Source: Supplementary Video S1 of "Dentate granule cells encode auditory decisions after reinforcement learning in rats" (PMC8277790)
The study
The authors train rats to poke a center port, hear a cloud of low or high tones, and go to one of two side ports for water. They image calcium in granule cells of the dentate gyrus (part of the hippocampus) over the course of training.

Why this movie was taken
It is cited with the description of the recording method. Long Evans rats received AAV9-CaMKII-GCaMP6f in the dorsal dentate gyrus; a 1.0 mm wide lens was later implanted about 200 µm above the granule cell layer, and a head-mounted miniature microscope recorded at 20 frames per second. Left panel: camera view of the rat in the three-arm chamber (100 × 70 cm). Right panel: grayscale microscope view; GCaMP6f gets brighter when calcium rises. The left panel is black in the last frame. No clock, scale bar or labels are seen in the first and last frames. The training session, playback speed and whether the right panel is motion-corrected are not stated.

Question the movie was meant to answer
What calcium signals can be seen in the dentate gyrus of a freely moving rat, and do they change with time or with what the rat is doing?

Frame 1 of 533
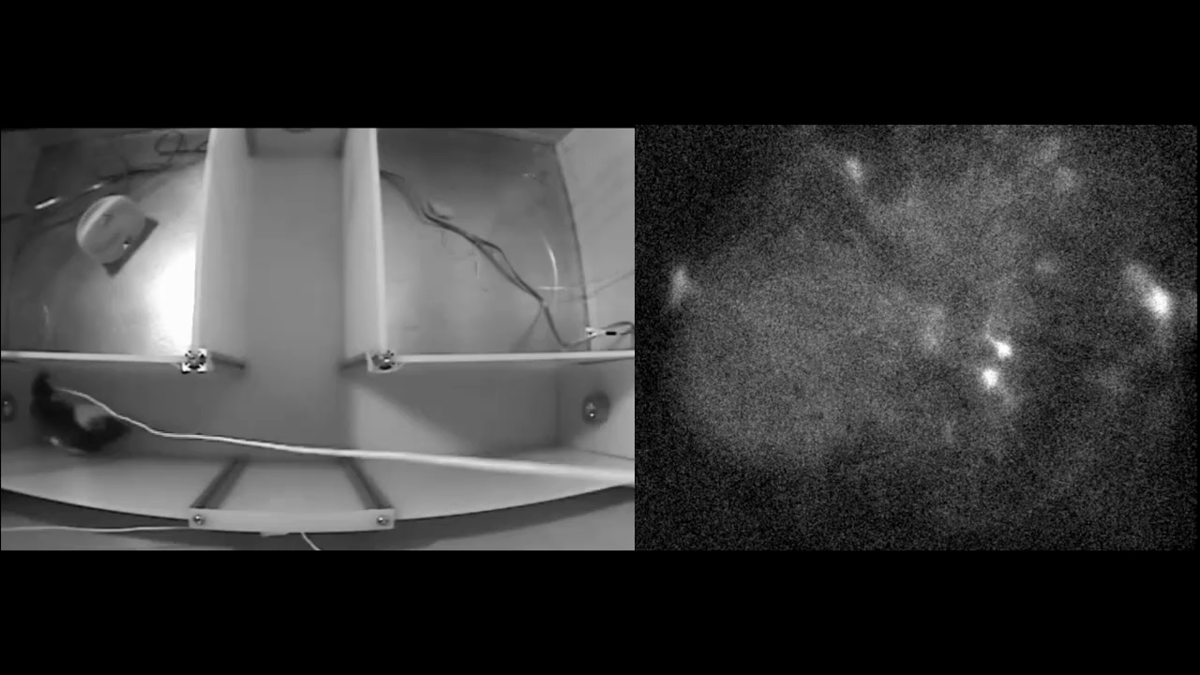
Dentate granule cells take in cortical signals about place, sound and other cues through the perforant path and pass them to CA3 along mossy fibres. In other recordings they sit far below spike threshold under strong interneuron inhibition, so only a small minority fire at any time, which is thought to keep similar experiences distinct. When a granule cell fires, especially in bursts, calcium enters through voltage-gated channels and GCaMP6f brightens within tens to hundreds of milliseconds, then fades over several hundred milliseconds or more. The reporter therefore follows recent firing without resolving every spike. The experiment asks whether these cells' activity changes as the rat moves through a tone-guided choice for water.

At this moment the tethered rat is at the end of one side arm, close to what is probably a reward port; whether it is drinking cannot be seen. A few cells stand out: two neighbouring compact somata, a bright elongated spot at the field's edge that may be more than one cell, and several fainter ones. This fits sparse activity, but one frame cannot separate a calcium rise from steady high expression. The diffuse glow probably mixes out-of-focus cells and neuropil, and silent granule cells may be hidden within it.

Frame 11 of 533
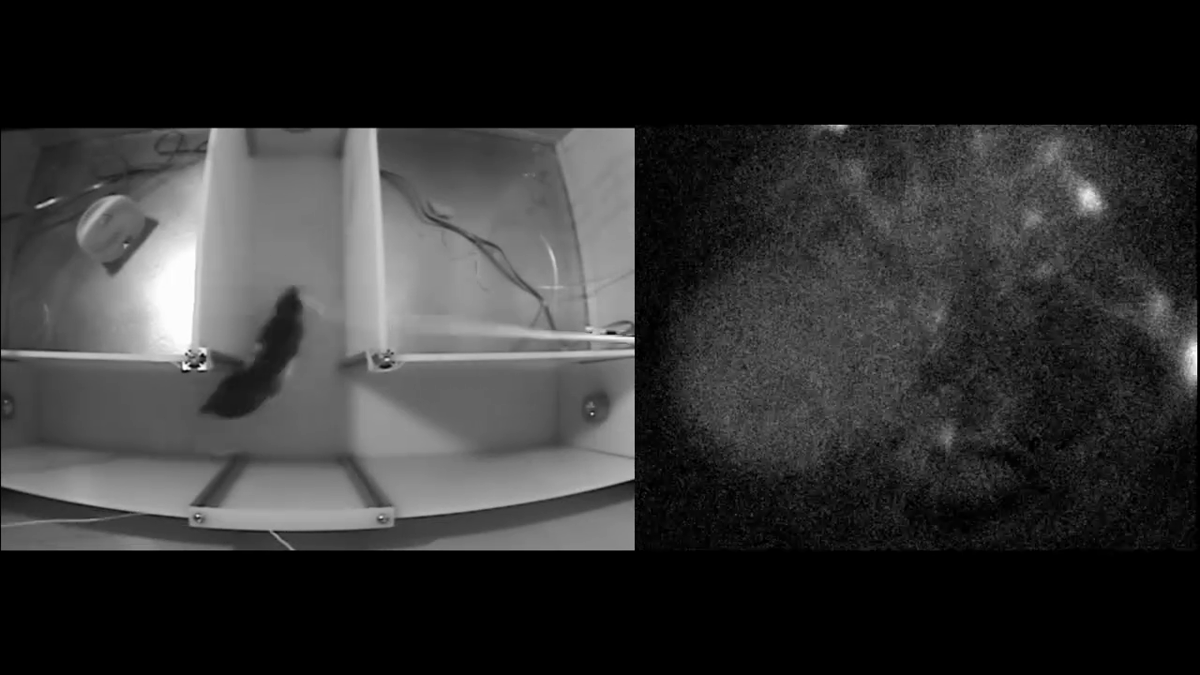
Over this interval the active set of cells turns over as the rat swings round, leaves the side arm and heads into the central arm, probably toward the centre port. The neighbouring pair does not fade together: one soma dims first, its partner stays bright a little longer, then both sink into the background. Their brightness was therefore a calcium transient, not just high expression. The elongated source near the edge fades more slowly. Meanwhile a small source at the opposite margin, already lit at the start, fades within a few frames, and others light up later, including a strong source at the field's edge. Because sources keep their positions but change at different times, a shift of the brain or focus explains this poorly.

A thick curved process runs into the edge source, brightens with it and tapers away from it, so it is probably a dendrite of that edge cell, though the cell type is unclear. Each firing bout is probably brief and followed by calcium clearance. One run cannot tie any cell to turning, running or place, and the rat's abrupt turn suggests sped-up playback, so decay times cannot be read directly.

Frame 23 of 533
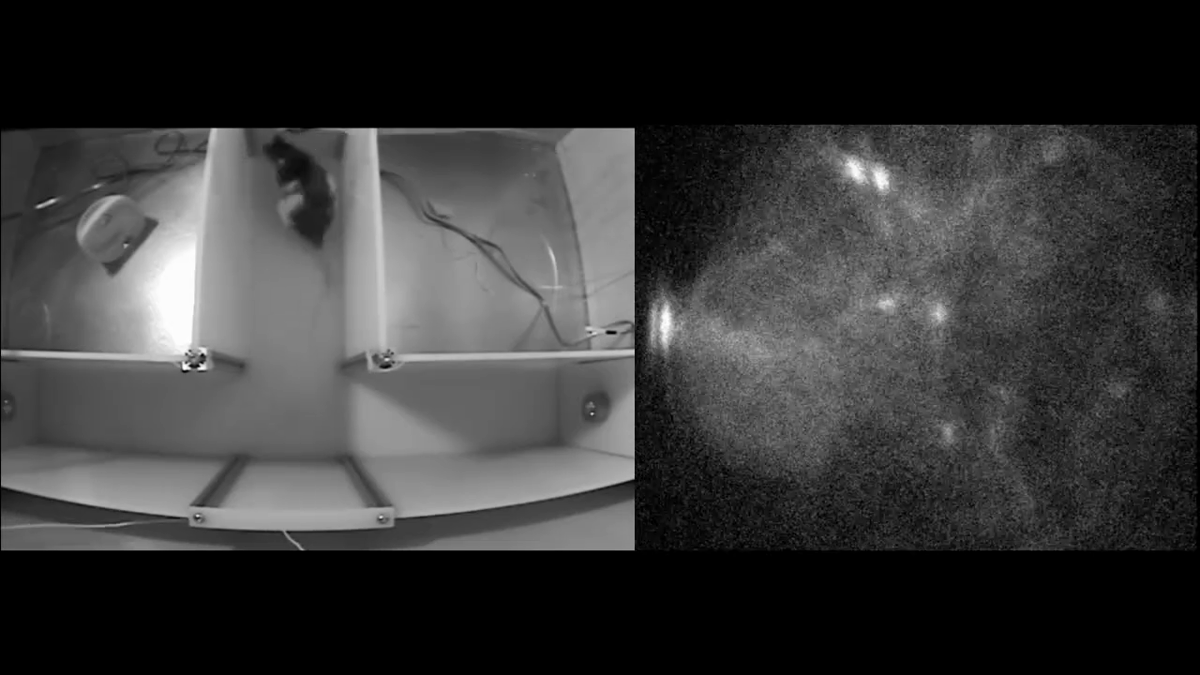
As the rat finishes its run and pauses at the end of the central arm, probably at the centre port, the active set turns over again. The cells active on entry, including the strong edge source, fade during the run, leaving mostly weak signals. Once the rat has arrived, one soma flares together with a long thin process running from it. The process dims first while the soma stays bright, as expected if calcium clears faster from a thin neurite with more membrane per volume; whether it is a dendrite or an axon is unclear. A neighbouring soma then catches up, so the two overlap but start separately.

As the rat turns its head and body aside, a source at the opposite edge rises with a broad glow beside it, probably neuropil or out-of-focus cells, and two central cells strengthen. Position, stopping, poking or the tone could each drive this activity; one visit cannot separate them.

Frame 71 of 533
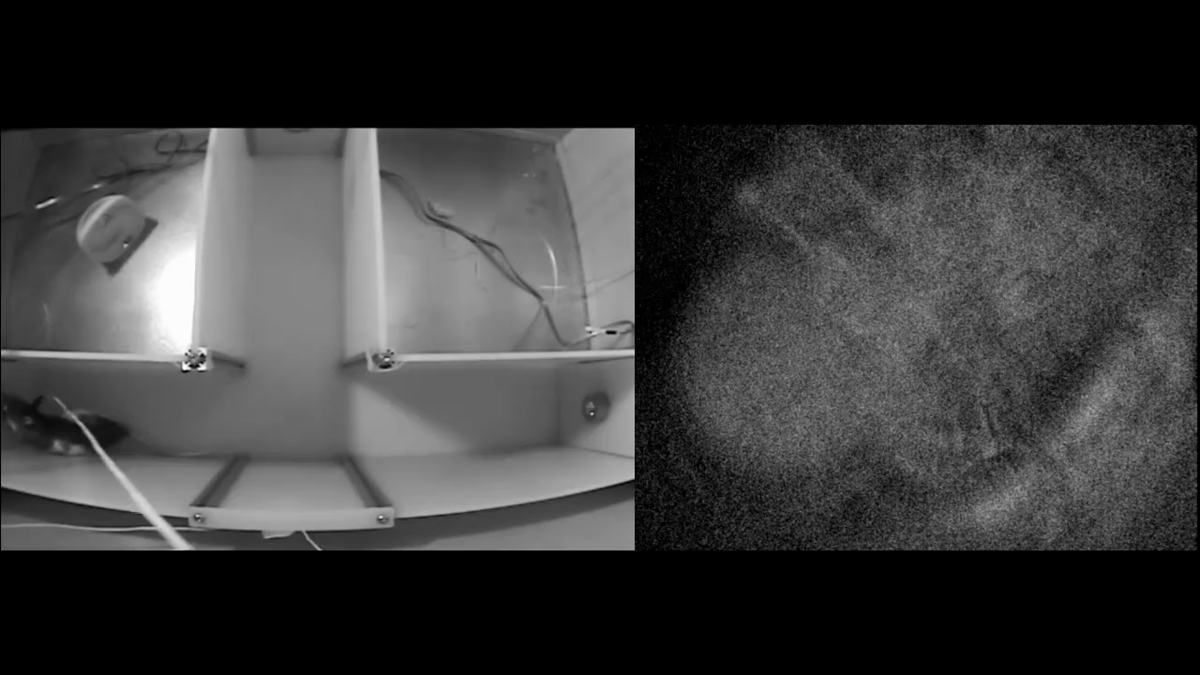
The granule cells go from scattered firing to near silence as the rat leaves the central arm, runs to a side arm and settles, probably at its port. Just before and during the turn, a thin, kinked process lights up for a few frames, leading to a source at the field's edge, probably a calcium-filled dendrite of a cell cut off by the field. During the run the set turns over once more: the strong edge source and one of the two neighbouring somata fade, the partner persists, and several other somata brighten. On arrival the partner is fading too, and almost no compact source stands out from then to the end of this interval. This staggered loss fits firing ending and calcium being cleared, rather than one abrupt loss of focus.

Meanwhile a broad band at the opposite side of the field brightens around arrival and stays up. It probably reflects shared neuropil or out-of-focus activity, though a focus or blood-volume change could mimic it.

Lower drive or stronger inhibition during stillness could explain the quiet, but cells were active while the rat paused in the central arm, so immobility alone is not enough. Place, licking or reward remain possible.

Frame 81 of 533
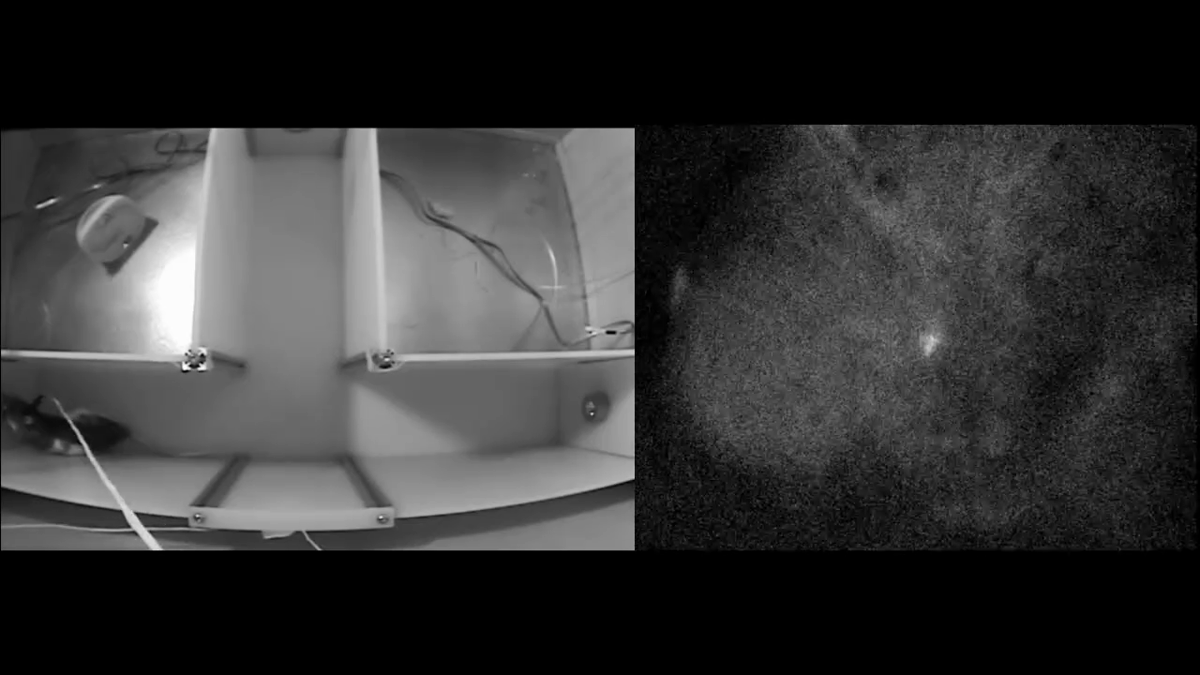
Firing returns while the rat stays in the side arm with little visible change in posture. One soma, barely visible at first, brightens over several frames, with faint thin processes at its peak. It sits where one of the two neighbouring somata glowed in the opening frame. It then dims to a faint trace as a second, separate soma nearby flares much more strongly, along with a source at the field's opposite edge that was also lit at the start. Both later signals are already declining by the end.

The second cell briefly shows fine branches fanning out around it, which fade before the soma. They are probably dendrites: the lens sits above the granule layer, and granule cell dendrites rise toward it. Their calcium could come from synaptic drive, local dendritic spikes or somatic spikes spreading back, which weaken strongly along these dendrites in slice recordings (PMC5896953).

The stop therefore holds both silence and firing, so place and stillness alone do not set which cells fire; licking, reward or internally generated activity remain possible. The broad band fades meanwhile, so it does not simply track presence at this spot.

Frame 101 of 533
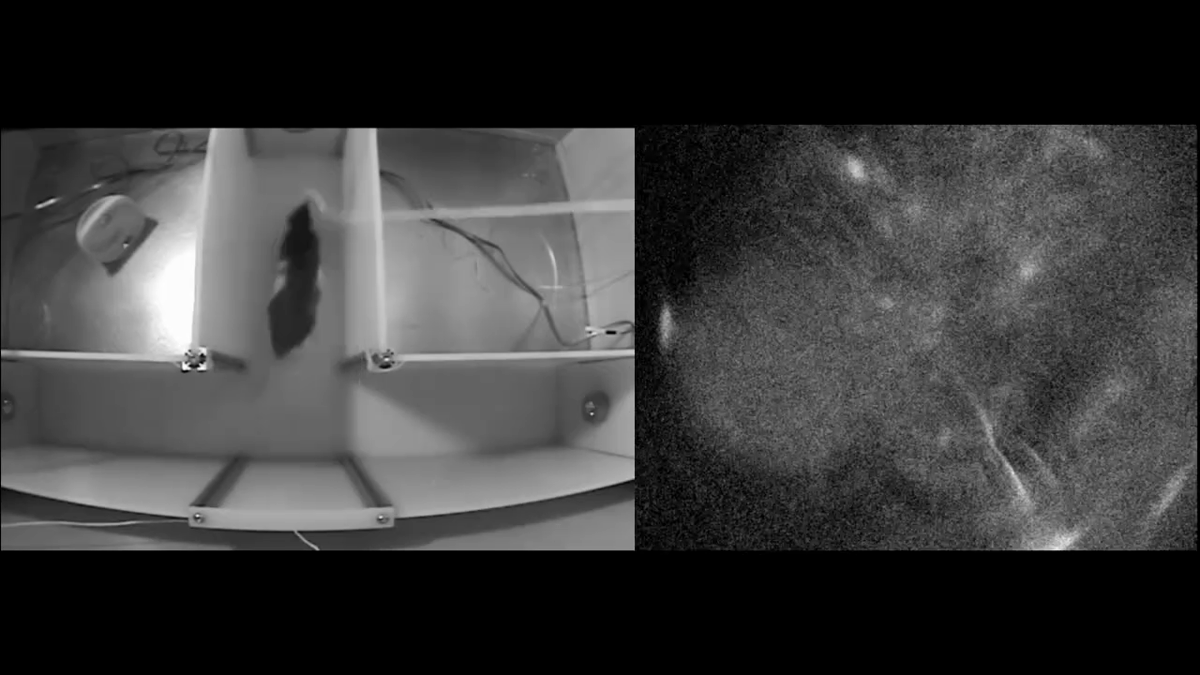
The cells run through an order they have already shown once, now earlier relative to what the rat is doing. While the rat is still at the side port, a marginal soma flares with its own broad process, and the edge cell with the thick tapering process bursts again. On the first trip that edge cell fired as the rat left the arm. Both processes are gone by the turn while the somata fade later, as expected if calcium clears faster from thin neurites.

During the turn and run, a central soma brightens and a marginal pair lights up. The source at the opposite edge then flares with its fan of glow, which narrows toward it and may be its own blurred dendrites. Last, the kinked process reappears with a second, finer one, converging on their edge source. The opposite edge cell peaks about 12 frames after the tapering-process cell, against 13 the first time, and the kinked process follows about 14 frames after it, against 15.

So the same cells keep their order and spacing although the rat is in a different place and movement at each step: the opposite edge cell fired at the probable centre port before, but now fires on the way there. An internally paced sequence explains this better than place or movement, though two passes cannot settle it.

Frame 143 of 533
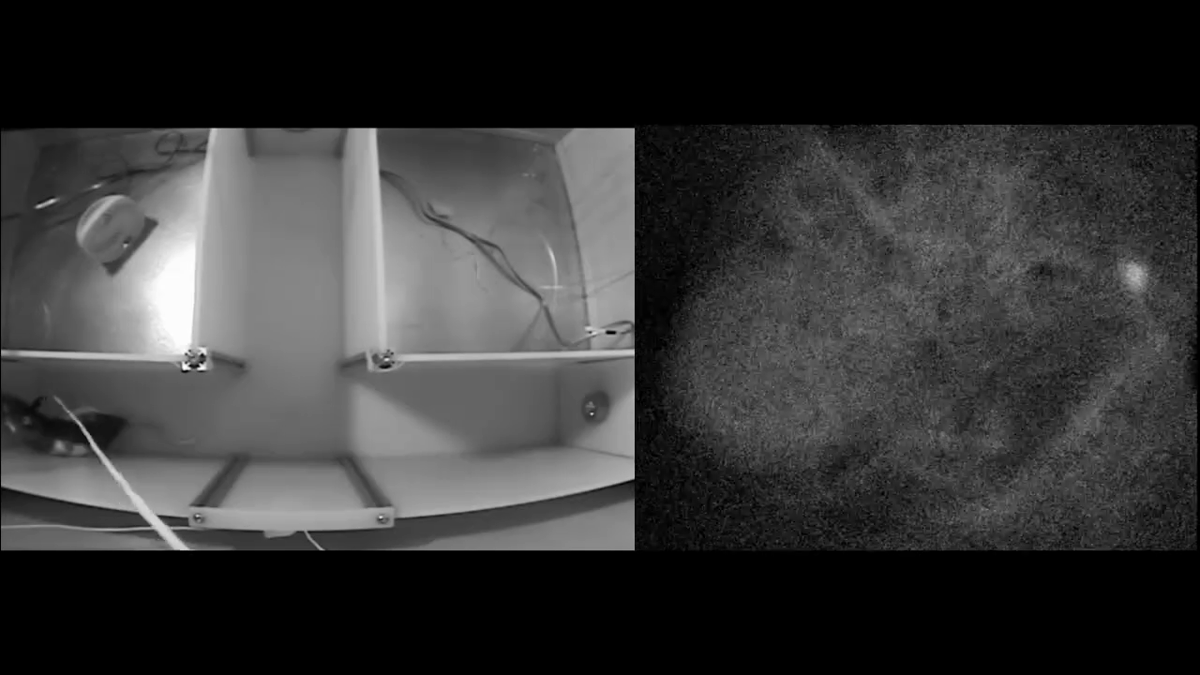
The granule cells finish the sequence and fall quiet as the rat visits the end of the central arm and runs to a side arm, then activity returns one source at a time once it has stopped. The kinked process vanishes by the time the rat reaches the central arm's end, while one soma remains faintly visible in place. That favours a brief calcium event in the process over loss of focus.

At the central arm's end a compact source inside the broad band brightens, with a thin process reaching well into the field for a frame or two. Part of the band's signal here is therefore an individual cell at its margin. Afterwards only the diffuse band remains through the run, and it weakens later in the stop. Its return around a side-arm trip could reflect shared neuropil input, but movement, focus or blood volume could also contribute.

At the side arm, one of two small, faint spots flares sharply and nearly disappears before a larger soma at the field's edge lights up. The small spot could be a sharply focused soma or a stretch of dendrite. Neither belonged clearly to the earlier sequence, so different cells can also fire alone during a stop, perhaps linked to reward or internally generated activity.

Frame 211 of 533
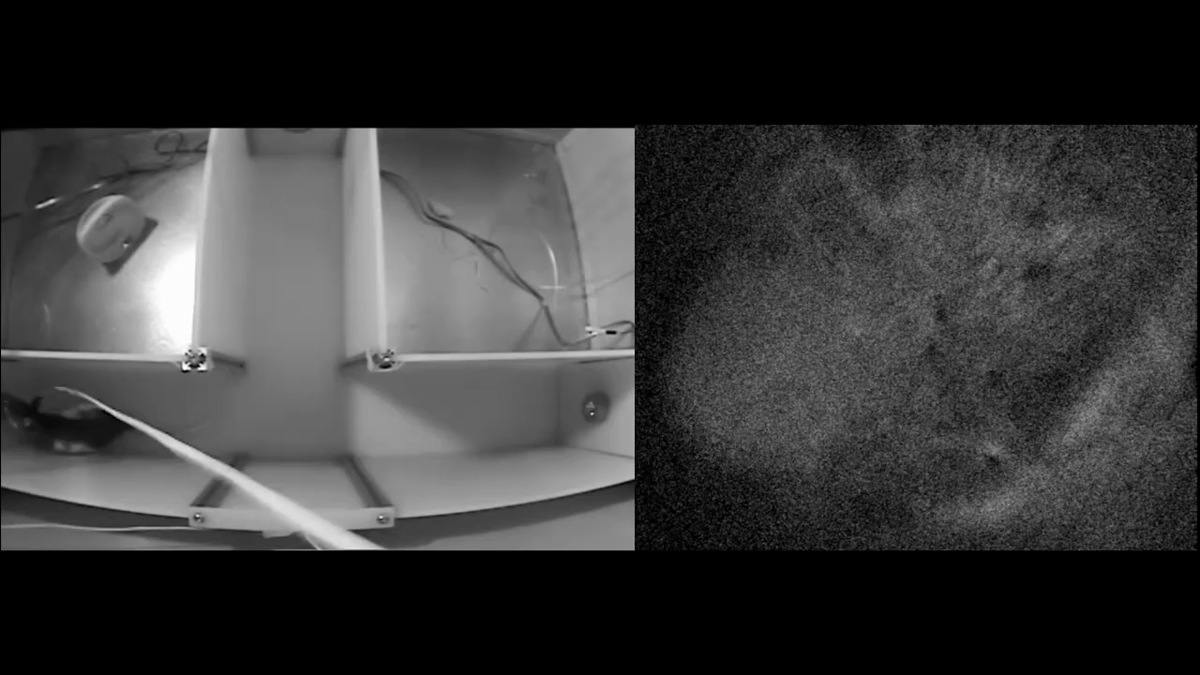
The cells run the same sequence a third time, and now most of it happens while the rat stays in the side arm. As the lone edge soma fades, a multipolar soma lights with its processes, then the radial soma beside it, then the edge cell with the tapering process. About 12 frames later the opposite edge cell flares with its fan of glow, alongside the marginal pair and several central somata, just before the rat turns to leave. This is the order and spacing of the two earlier passes, although on those the opposite edge cell fired at the probable centre port and then during a departure run. The sequence has slipped earlier again relative to the trip, so arriving at a place or starting to run cannot be its trigger.

One marginal soma and one other remain bright through the turn; the marginal one is still dimly visible at the central arm's end. The compact source within the broad band flares on the way, as it did after the previous pass. Then almost no compact signal remains during the run back and on arrival, apart from one soma that flashes briefly.

The broad band is weak while somata are active and rises as they fall quiet. Inhibition of somata with continued synaptic input could explain that, but focus or blood-volume changes remain possible.

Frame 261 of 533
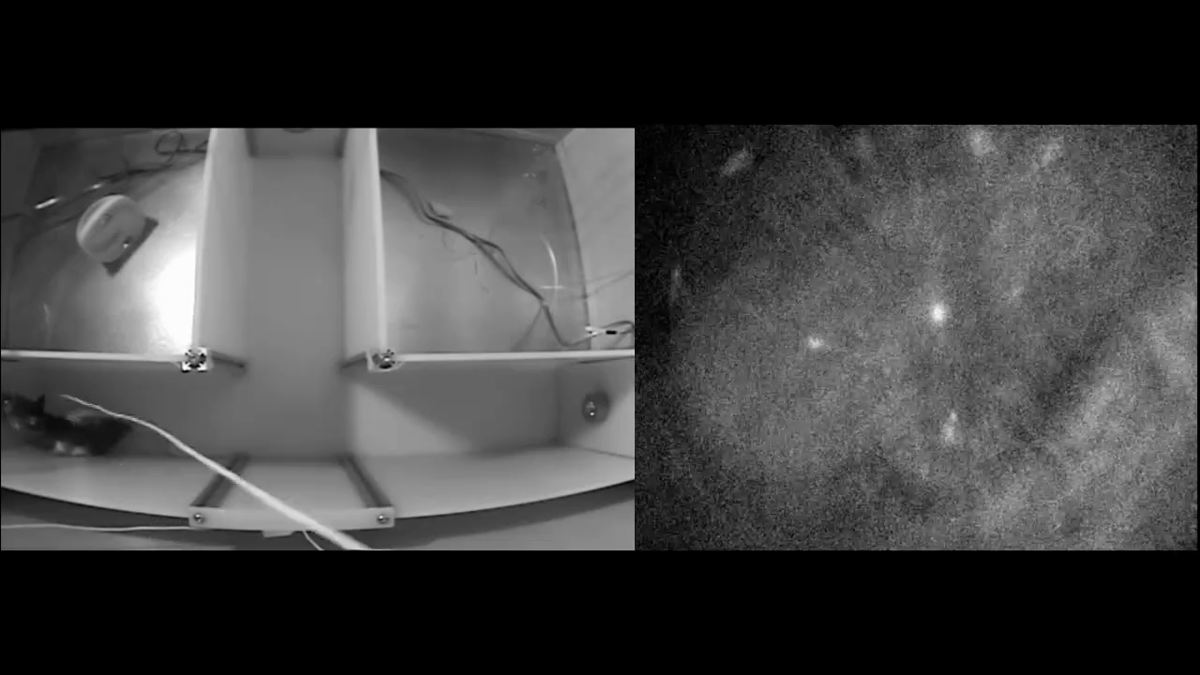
The sequence starts a fourth time, again with the rat in the side arm. The lone edge soma flares first, then the multipolar soma, then the radial soma with fine branches fanning out around it, then the edge cell with the tapering process, whose process is lost before its soma. The wait since its last burst is about 78 frames, close to the 74 and 77 of the earlier gaps, although the rat has been sitting still for most of it.

The second half then takes a different route. Instead of the opposite edge cell with its fan of glow, sources on other margins light up and a central soma next to the radial one becomes very bright. The kinked process appears on time, about 14 frames after the tapering-process cell, but thicker and brighter, and reaches from its edge source almost to the central somata. Either end could own it. By the end it has vanished while the central soma stays bright, as expected for a thin neurite. Brief dark streaks nearby mean movement or image processing may have affected its appearance.

The broad band weakens as somata activate, then returns with the rat still settled and several somata active, along with a brightening of the whole field. The band and somatic silence are therefore not strictly tied together.

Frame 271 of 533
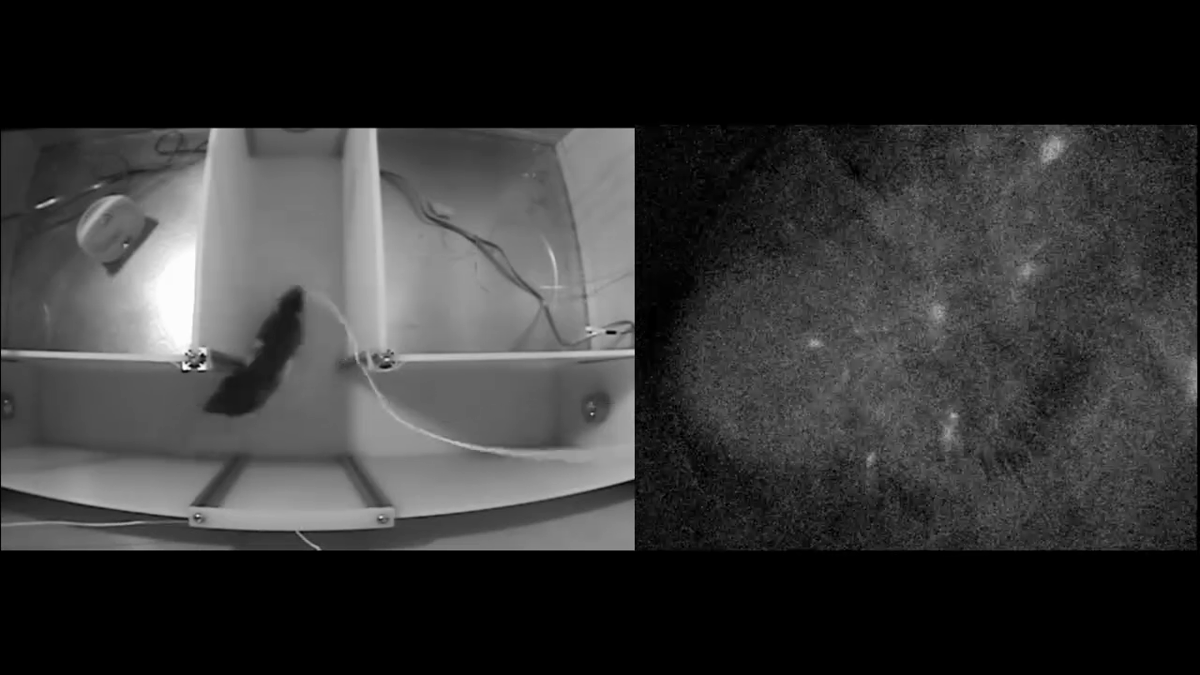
The granule cells remain active as the rat turns, leaves the side arm and enters the central arm, repeating the overlap between the end of the stop and departure. The central soma that peaked earlier declines steadily without moving. As the rat turns, an edge source brightens within its broad glow, and an elongated streak appears near another margin. A compact soma then flares where the streak lay and is already fading as the rat enters the central arm.

Here the spread-out signal comes before the soma, whereas most earlier processes rose with their soma and faded first. If they belong to one cell, dendritic input or local dendritic spikes may have preceded somatic firing, or a thin neurite may simply fill with calcium faster. Overlapping cells or a focus shift during the turn remain possible.

The broad band fades during the departure run. The surrounding field dims too, so reduced shared activity, focus and image scaling cannot be separated.

